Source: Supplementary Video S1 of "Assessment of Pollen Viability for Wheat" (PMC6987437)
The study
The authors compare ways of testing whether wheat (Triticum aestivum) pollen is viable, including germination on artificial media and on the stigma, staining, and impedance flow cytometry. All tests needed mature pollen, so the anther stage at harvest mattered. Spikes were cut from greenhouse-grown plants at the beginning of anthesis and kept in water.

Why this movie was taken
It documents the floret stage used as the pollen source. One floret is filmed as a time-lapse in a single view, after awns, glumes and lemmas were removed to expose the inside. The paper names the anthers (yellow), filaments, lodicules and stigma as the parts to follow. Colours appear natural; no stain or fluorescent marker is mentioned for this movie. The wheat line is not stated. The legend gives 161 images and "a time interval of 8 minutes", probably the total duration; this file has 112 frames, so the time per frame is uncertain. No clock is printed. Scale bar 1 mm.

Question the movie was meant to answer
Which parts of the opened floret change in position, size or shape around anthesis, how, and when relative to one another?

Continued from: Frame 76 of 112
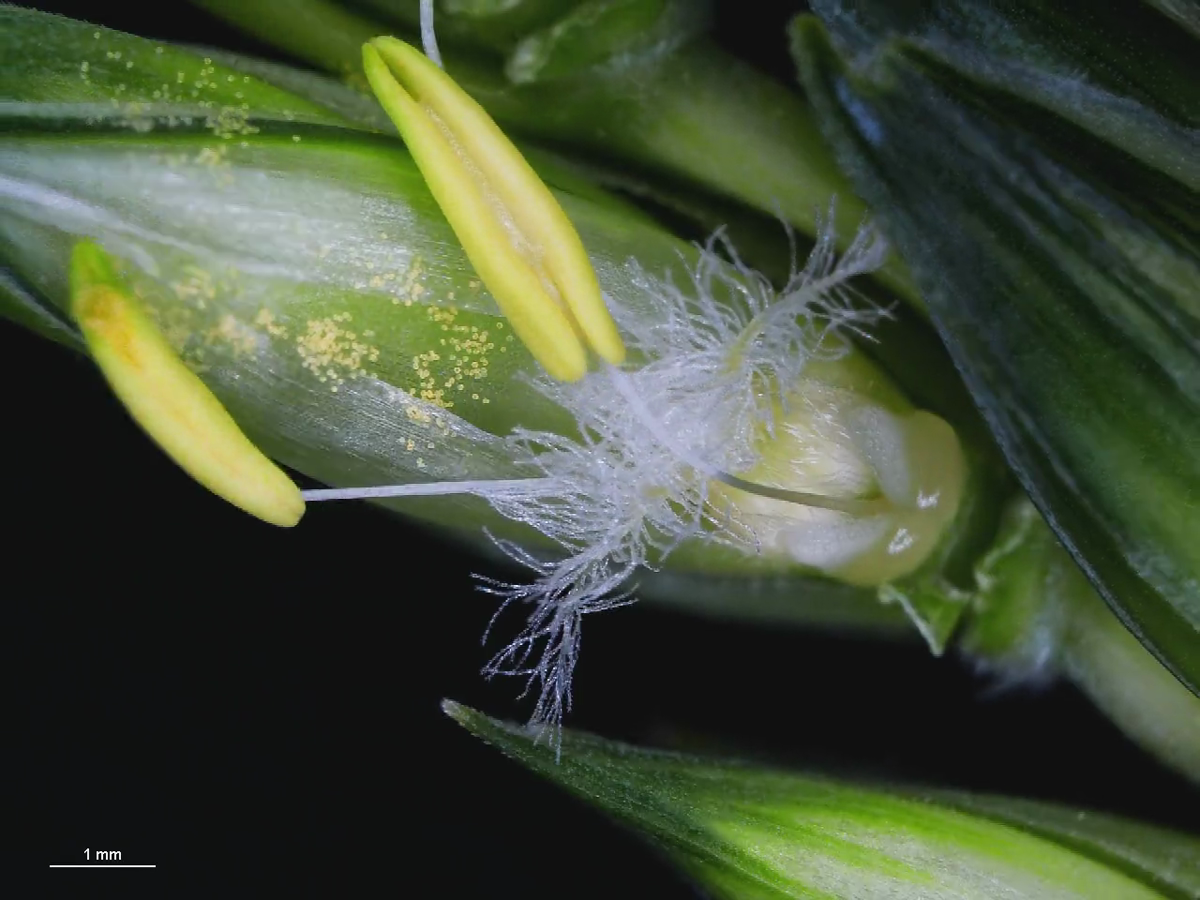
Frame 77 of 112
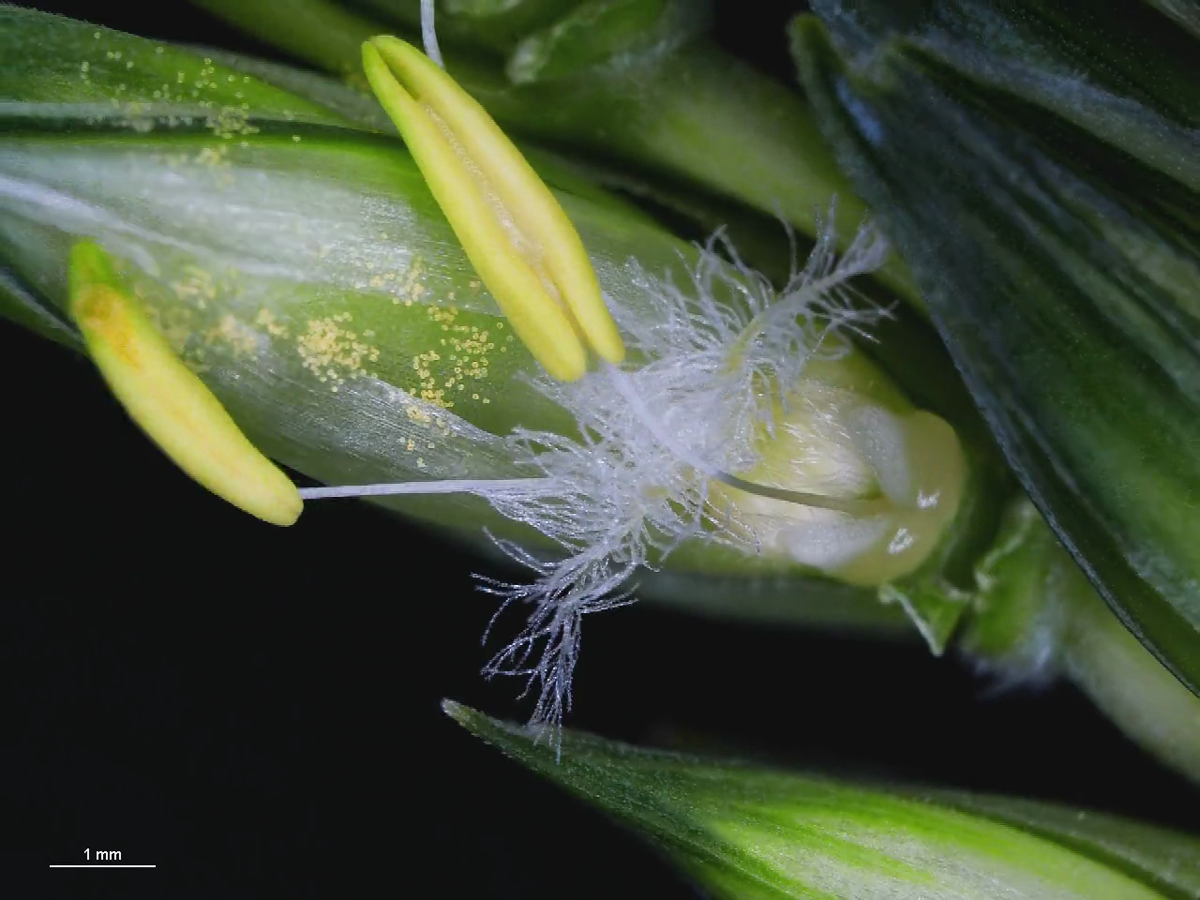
The outward-leaning rear stamen continues its slow creep, and little else in the floret changes. Its anther base moves only about 0.03 mm farther from the stigmas, with the filament end following it, while the tip stays almost still. This is a small step in the direction of the earlier drift, so residual filament elongation or slight straightening is probably continuing, but one step this small cannot separate the two.

The deeper-toned patch near this anther's tip, its open apical slit, keeps its size and outline, so there is no sign of further gaping. The tip is out of focus here, so individual grains cannot be resolved and slight emptying could be missed. The palea clusters keep their arrangement, which argues against new shedding onto the visible palea.

The front anther, its interlobe slot, the spread stigmas and the swollen lodicules hold steady.

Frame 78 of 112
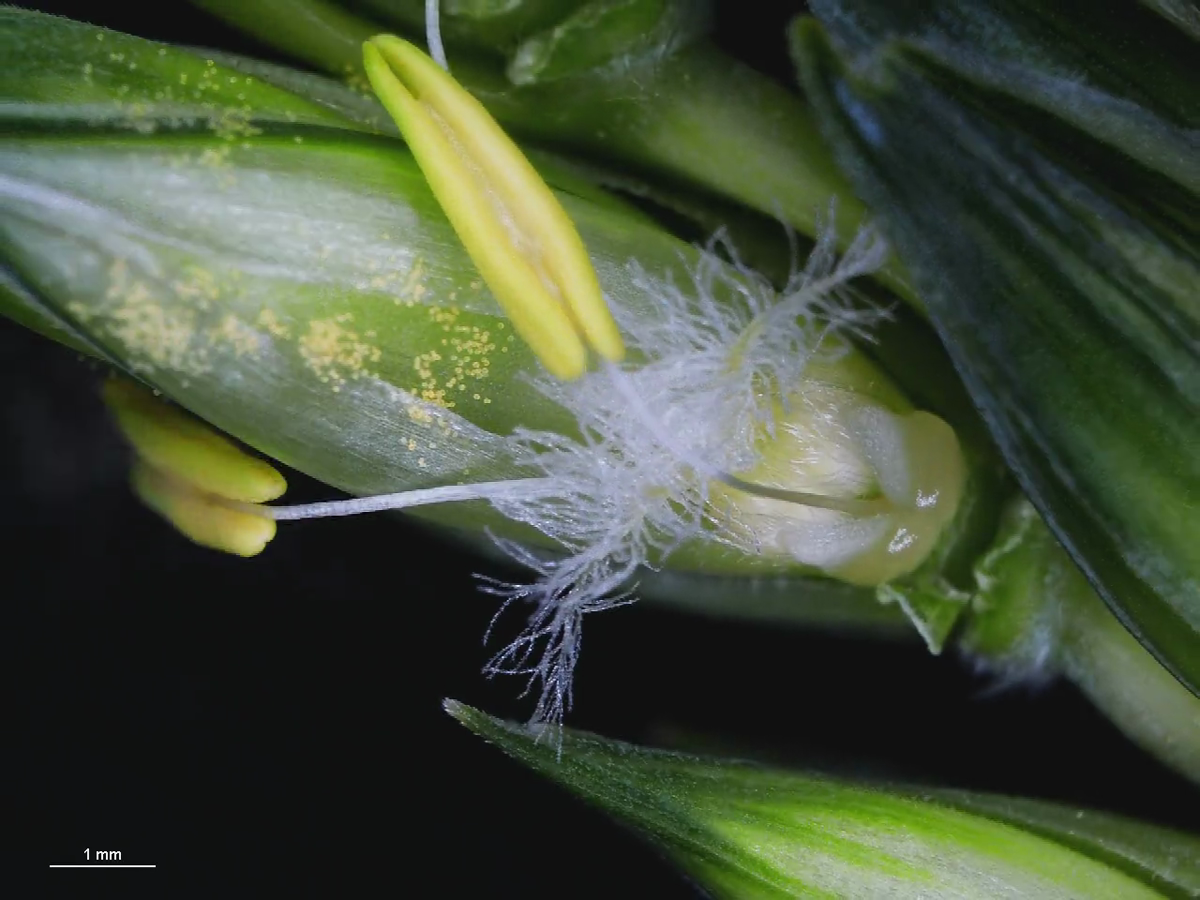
The second rear stamen has abruptly toppled off the palea, ending its slow creep much as its neighbour did earlier. Within one frame step, the anther tip swings about 1.3 mm over the palea margin while its base shifts only about 0.3 mm. The anther also rolls, bringing both basal lobes and the filament junction between them into view. It now looks shorter and its tip is dim and soft, so it has probably tipped away from the viewer rather than shrunk. The front anther holds its place, so this is a local loss of support: the lengthened, flexible filament probably let the anther slip and hang. In wheat generally, extruded anthers dangle this way, exposing remaining pollen to air currents.

The topple reveals a dense pollen patch where the slit-bearing tip had rested. Grains may have collected beneath it or been shaken out now, so the earlier "no new shedding" applied only to uncovered palea. The slit is now hidden. The stigmas and lodicules hold steady.

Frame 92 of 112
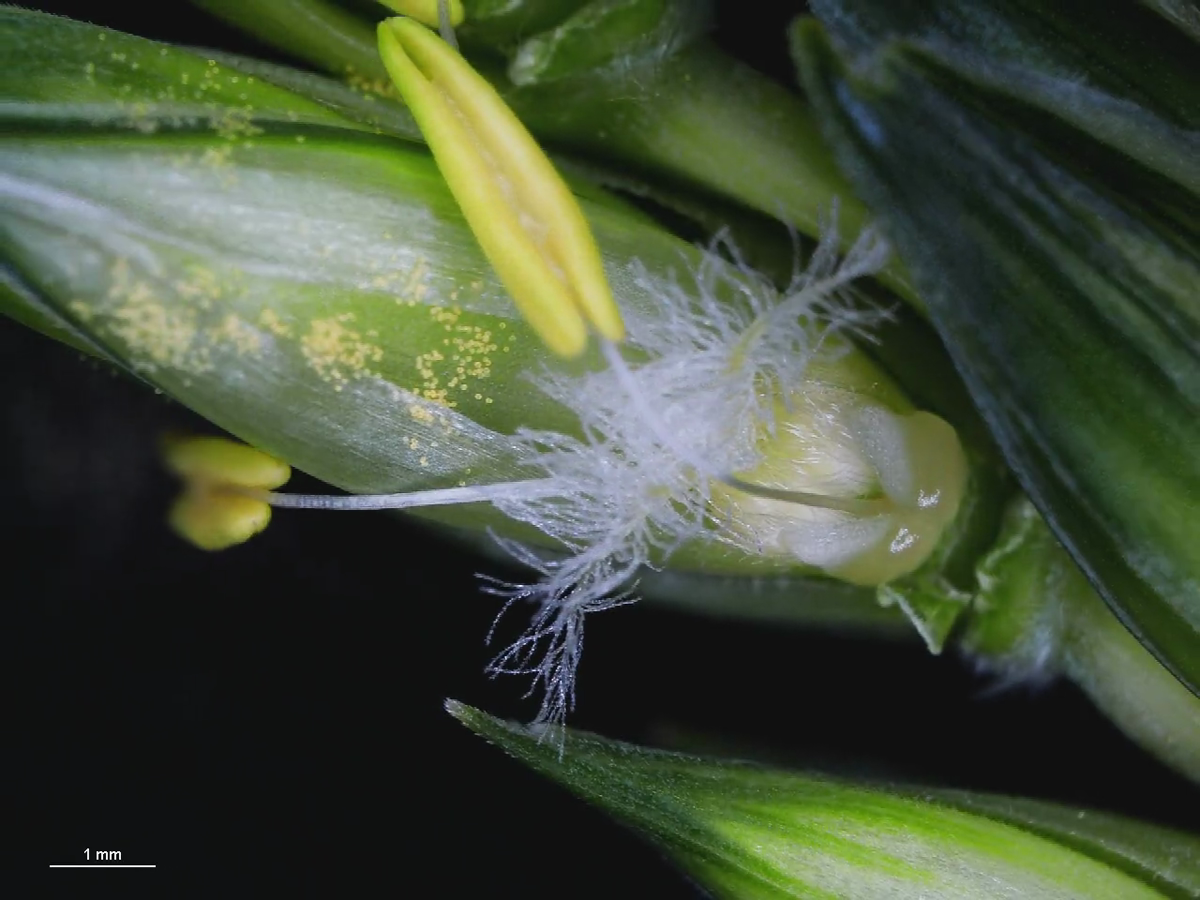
The two toppled stamens keep turning and bending, probably as they sag under their own weight, while the front filament is still slowly lengthening. The lower rear anther turns progressively away from the viewer until its basal lobes are seen almost end-on, with most of the turn coming early. Its base shifts only about 0.1 mm, so the anther is pivoting at its junction with the filament, and its shorter outline is foreshortening, not shrinkage. The filament also curves slightly near the anther, as expected for a thin stalk bending under a load, although the movie does not show which way gravity acts.

The upper rear anther's basal end comes back into view beyond the front anther's tip. Outward growth alone would not bring it back, so its filament has probably bent or sagged; early turgor loss is possible but unproven.

The front anther's tip and base each advance about 0.2 mm, with no clear dehiscence. The palea clusters hold their pattern, showing no new burst there, although pollen falling from the hanging anthers could miss the palea. The stigmas and lodicules hold steady.

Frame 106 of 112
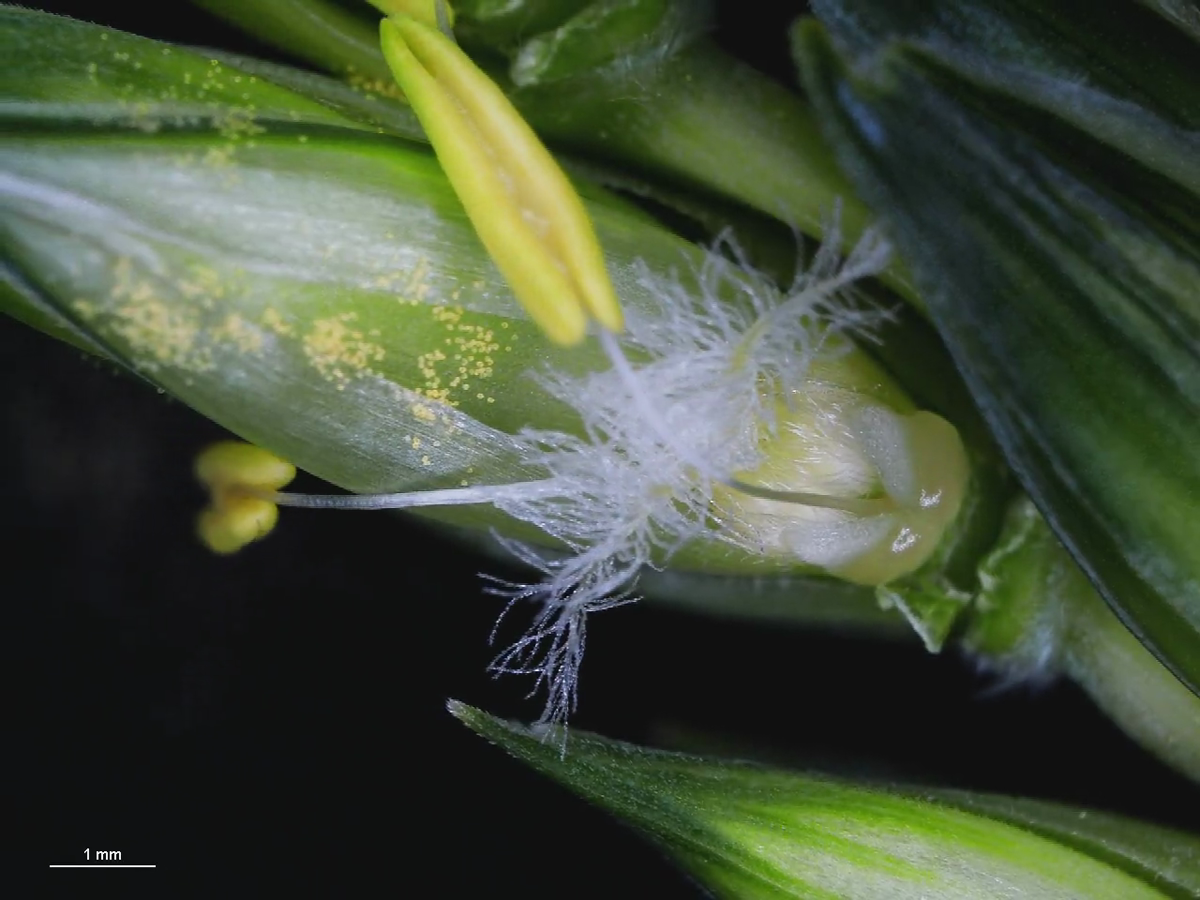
The floret's burst of stamen extension is nearly spent, and what remains is mostly slow turning of the toppled anthers, probably sagging. The lower rear anther keeps turning away from the viewer, so its two basal lobes now look rounder and almost end-on. Its far edge draws in by about 0.3 mm, gradually, while its filament junction shifts less than 0.1 mm, back toward the stigmas. Continued lengthening alone would push the junction outward, so that filament has probably stopped growing or is bending faster than it grows. Weight on a thin, possibly softening stalk would explain this. Slightly more of the upper rear anther's basal end comes into view, which fits a similar sag.

The front anther advances only about 0.1 mm, roughly half its gain over the previous, equally long run of frames, so its filament is probably approaching its final length. Its lobes remain full, without visible pollen release.

The palea clusters are unchanged. The stigmas stay spread and the lodicules still look swollen, so lodicule collapse, which in wheat generally lets the floret close (PMC5853862), has not visibly begun.

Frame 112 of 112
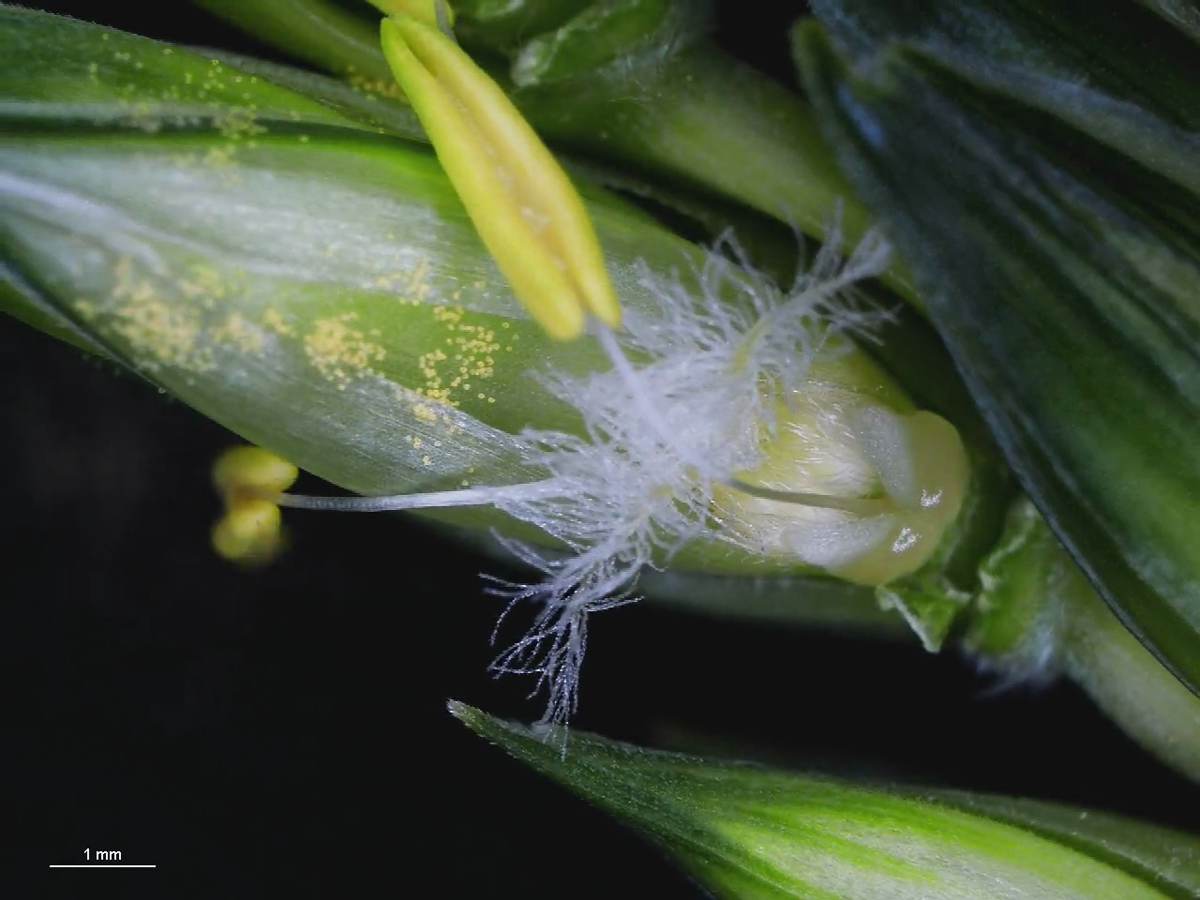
The floret ends the movie in a late phase: stamen extension has almost stopped, while the toppled lower anther still turns, probably sagging. This anther creeps at first, then makes a small turn in the final step. Its far edge draws in by nearly 0.2 mm overall, its lobes line up more nearly one above the other, and the lower lobe softens, through defocus or movement. The filament junction shifts under 0.1 mm back toward the stigmas, again favouring bending under load, perhaps with some turgor loss, over growth.

The front anther advances only about 0.05 mm at most and stays full, without visible pollen release, so the three stamens never synchronised. The palea pollen is unchanged.

Over the whole movie, pollen release overlapped rapid filament elongation, before the two rear anthers toppled. The lodicules bulged outward early, alongside filament growth, then held their size, so they probably finished swelling during filming and their collapse lies beyond it. The stigma branches drifted only during the early extrusion and then stayed spread.

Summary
Wheat stamens lift their anthers on rapidly lengthening filaments while the lodicules finish swelling and the anther walls open. The speed suggests turgor-driven cell expansion, although turgor was not measured. If the 8 minutes cover the 161 images of the legend, images were about 3 s apart; if they span this file's 112 frames, about 4 s. Times are rough, because a recording break is likely between frames 36 and 37. The anthers began packed around the pistil (frame 1). By frame 15 (about 1 min) the filaments were extending, the lodicules had bulged, and single grains had already reached the palea from the rear anthers' apical slits. Larger releases followed at frame 29 (lower rear) and frames 33–35 (upper rear), about 2 min in, during extension. Growth then slowed, with pivoting and rolling dominating. The upper rear anther toppled at frame 55 and the lower rear at frame 78, and both later turned and bent, probably sagging. The front anther's base moved about 1.1 mm by frame 33, 1.9 mm by frame 54 and 2.3 mm by the end, with no visible pollen release. Pollen probably remains in the rear anthers, because much of their interior was never seen.

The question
The movie answers most of it. Filament elongation and anther displacement are clear (frames 1–54), with toppling at 55 and 78 and turning through 112. Apical opening and shedding overlap elongation (grains from frames 2–10, bursts at 29 and 33–35), but dehiscence onset is unclear because slits were already suspected at frame 1, and rolling hides or reveals them. Anther size changes cannot be separated from foreshortening.

The lodicules' free edge moves outward about 0.10 mm by frame 15 and 0.16 mm by frame 33, against 0.02–0.07 mm for the glume behind, and levels off after about frame 54. Highlights appearing in frames 2–5 fit a more convex surface. Swelling is therefore likely, early and simultaneous with filament growth, but the ovary shifts the same way, so its size is uncertain. Collapse is not seen. The stigma tips also drift toward the floret base, by about 0.3 mm (upper) and 0.5 mm (lower) by frame 33, then largely stop.

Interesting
1. The front stamen extends less and stays closed while both rear anthers shed. This could reflect stamen position, maturity or dissection damage. The asynchrony is clear, but its cause is unknown. Filming many florets from several sides, and sampling pollen viability per anther, would test it.

2. The rear anthers creep, then topple within one frame, uncovering dense pollen where they had rested. The front anther hardly moves in those steps, so they are not recording breaks. Filament growth may store a mechanical instability that contact delays, and toppling may shake grains loose. The jumps are certain; shaking is a guess. High-speed side views and grain counts around each topple would test it.

3. A cut green flap at the floret base curls between frames 1 and 76, and the upper stigma's hairs look less spread late on. Drying may affect the opened floret and hasten dehiscence or sagging. Confidence is moderate for the flap and low for the stigma, where defocus could mislead. Controlled humidity and intact florets would test it.

